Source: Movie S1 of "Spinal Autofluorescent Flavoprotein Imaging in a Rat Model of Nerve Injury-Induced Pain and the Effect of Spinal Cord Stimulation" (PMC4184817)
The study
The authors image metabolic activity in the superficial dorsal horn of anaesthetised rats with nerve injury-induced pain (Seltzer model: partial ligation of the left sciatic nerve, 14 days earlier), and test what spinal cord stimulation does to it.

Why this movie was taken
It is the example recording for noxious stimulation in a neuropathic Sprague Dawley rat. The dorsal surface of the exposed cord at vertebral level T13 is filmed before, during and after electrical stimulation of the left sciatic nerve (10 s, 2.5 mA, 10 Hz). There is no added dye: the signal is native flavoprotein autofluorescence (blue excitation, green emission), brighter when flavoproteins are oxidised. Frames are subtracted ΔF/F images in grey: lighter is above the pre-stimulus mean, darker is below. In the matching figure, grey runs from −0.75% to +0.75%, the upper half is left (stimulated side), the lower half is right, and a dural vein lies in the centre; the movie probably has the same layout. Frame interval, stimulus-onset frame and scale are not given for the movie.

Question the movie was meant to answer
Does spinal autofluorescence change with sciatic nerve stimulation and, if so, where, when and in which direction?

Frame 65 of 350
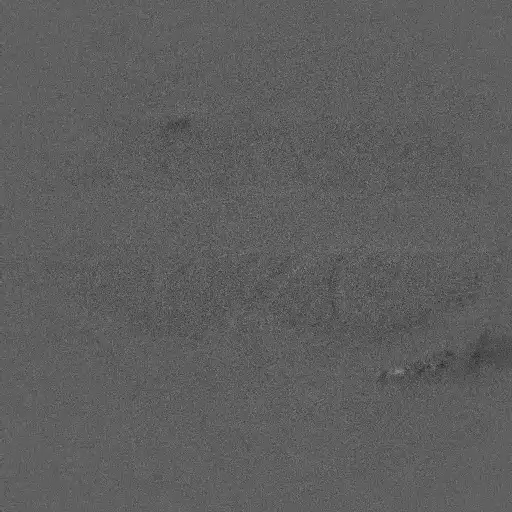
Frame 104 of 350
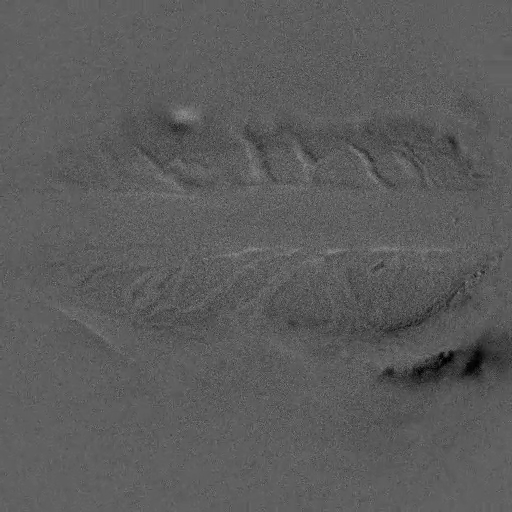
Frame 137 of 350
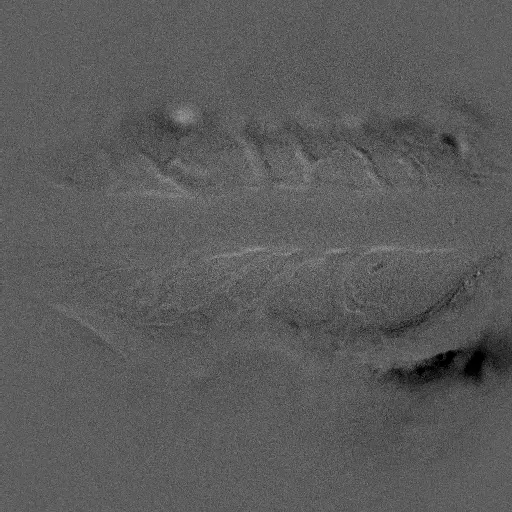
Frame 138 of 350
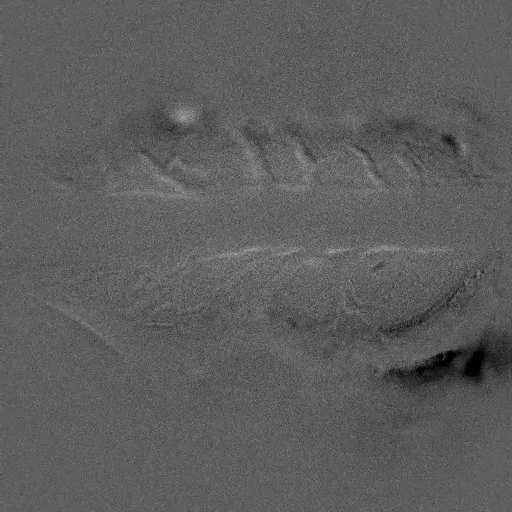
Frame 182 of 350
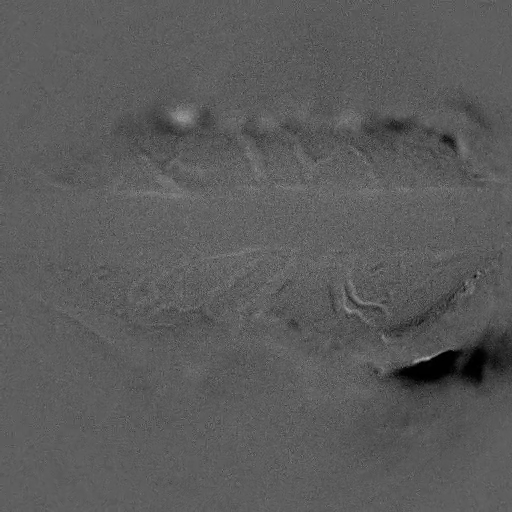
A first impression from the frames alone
Slow brightening of medial cord tissue on both sides after the probable stimulus onset, with no left excess. Seen: tissue on both sides stops its baseline darkening, becomes lighter than the surrounding field by about frames 130-140, revives near frame 170, then fades. Left and right match and the lateral margins stay dark. Known: sciatic afferents drive mainly same-sided dorsal horn, and in mice the flavoprotein signal peaks in under a second (PMC4499883), so a slow symmetric rise was not the expected result. Inference: possible causes are a fall in tissue blood volume (a blood pressure or vasomotor response to noxious input), a height or focus change, or oxidation recruited on both sides through commissural or descending pathways. The last would be the most novel, but it is the least supported.

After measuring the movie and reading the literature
Both sides of the cord brighten together, slowly
In one rat recording, tissue next to the spinal cord's midline brightened slowly on both sides after one sciatic nerve was stimulated; the paper already plots this, its sharp peak is a field-wide light flicker, and what causes the slower part cannot be told from this movie.

First, what could not be done: there is no sham, reflectance, pressure or inhibitor record and no raw data, so the cause of the slow brightening is untested. Everything below is one recording of one rat.

The pixels bear out the first reader. Both medial strips darken to a low near frame 72, then rise by 5.6 (left) and 5.0 (right) grey levels between frames 91-104 and 126-137, in 19 of 19 column blocks on each side; no comparable rise occurs in frames 1-50. Before frame 138 the tissue only regains about its own baseline, and looks light because its surroundings fell. Left and right are not distinguishable (difference 0.6, CI -0.2 to 1.4), although 13 of 19 blocks favour the left, so a small excess remains possible.

The sharp peak near frame 138 is a separate event. It is the largest step in the movie, and a brightness-proportional fit made only outside the cord predicts its size in all four cord bands. That is how a lamp or exposure fluctuation behaves. Fig 2C shows the same peak at about 9 s on both curves, so it was in the authors' data; in this example it probably sets the reported maximum.

The slow rise is harder. It fades with distance from the midline while lateral tissue darkens, together on both sides, and the central vein brightens too. Scaling from the vein accounts for about half of it. I therefore lean towards shading or geometry (about 45%), but my own tests of that were weak: the outer field predicts the opposite sign, the breathing mode predicts almost nothing, and shift or focus terms add little, above all on the left. Oxidation on both sides stays possible (about 25%), although mouse responses peak in under a second. Blood is a third option (20%): sciatic stimulation raises pressure and cord flow in rats, but my vessel test was indecisive.

The paper has the core result. Fig 2C plots slow rises on both sides of this recording, and Fig 3 reports contralateral responses with no significant side effect. The text's 'steep increase immediately' does not match that plot, which first dips. The left excess in Fig 2C falls within what box position alone can give. These cautions concern one example, not the group data. Movie S2 drifts and moves, so it is no control. I score it low: real, already plotted, cause open.

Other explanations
Flavoprotein oxidation on both sides, about 25%. FOR: rise during the stimulus, none in baseline windows; confined to cord tissue in the outer-field fit; contralateral signal in group data (Fig 3). AGAINST: mouse responses start at 0.2 s and peak at 0.6-0.8 s to vibratory stimulation (PMC4499883), here the low is about 2 s and the rise runs to about 9 s (different species and stimulus, so only suggestive); vein also rises. No inhibitor or reflectance test.

Vascular or blood-volume change, about 20%. FOR: both-sided, seconds-long; 10 s sciatic stimulation raises arterial pressure and cord blood flow in rats (PMC10717833). AGAINST: more blood should usually darken tissue, so it suits the late dark phase better; vessel pixels did not brighten more than tissue in frames 126-137 v 91-104 (5.5 v 5.9 L, 3.7 v 5.4 R). From frames 61-75 the left vessels did (8.1 v 5.8) and the right did not (5.6 v 7.2), so the test is indecisive.

Mainly same-sided oxidation, about 10%. FOR: 13 of 19 blocks L>R; yellow box rises 1.8 more than purple; 74% of random box pairs L>R. AGAINST: matched-distance CI includes zero; random pairs span -2.0 to 4.3, so box position alone can give 1.8.

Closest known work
Nearest: PMC4184817 (source; opened), the same recording with both traces plotted; left as new are only technical cautions on this one example (field-wide step at the peak, box dependence, gradient). PMC4499883 (opened, passages): mouse spinal flavoprotein imaging, ipsilateral, peak 0.6-0.8 s, hemodynamic responses said to be not marked; differs in species, stimulus and speed. PMC6851834 (opened, passages): mouse, potentiation spreading to the non-stimulated side in ischaemia, measured at 0.6-1.0 s; not a slow both-sided response to one stimulus. PMC10717833 (opened, passages): rat 10 s sciatic stimulation raises pressure and cord blood flow; no autofluorescence. PMC4600897 (opened, passages): 2-deoxyglucose, contralateral ventral horn; different region and stimulated paw. The authors' method paper (ref 3) was not found and not read.

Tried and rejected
Simple breathing shift as cause: not supported, predicts 0.1 of about 5 (the mode was fitted on frames 1-60, so other motion is not excluded). Image shift and focus models: weak. Field-wide lamp change as the whole cause of the slow rise: outer field predicts -1.75, vein plus corner predicts half, so not supported as sole cause and not excluded as part. Absolute size: medial change at frames 126-137 is about +11 to +14 or +1 to +3 depending on the correction, so it is unreliable. Dark corners also fall by about 3 grey levels by frames 126-137, a non-brightness offset, probably display or coding. The brightness proxy explains the step over the field but almost none of its fine structure inside a cord band (held-out R2 0.08 L, 0.00 R; brightness is nearly flat there and one-frame noise is high). Vessel test: indecisive. S2 as control: unusable. Limits: 8-bit compressed video, no raw frames.

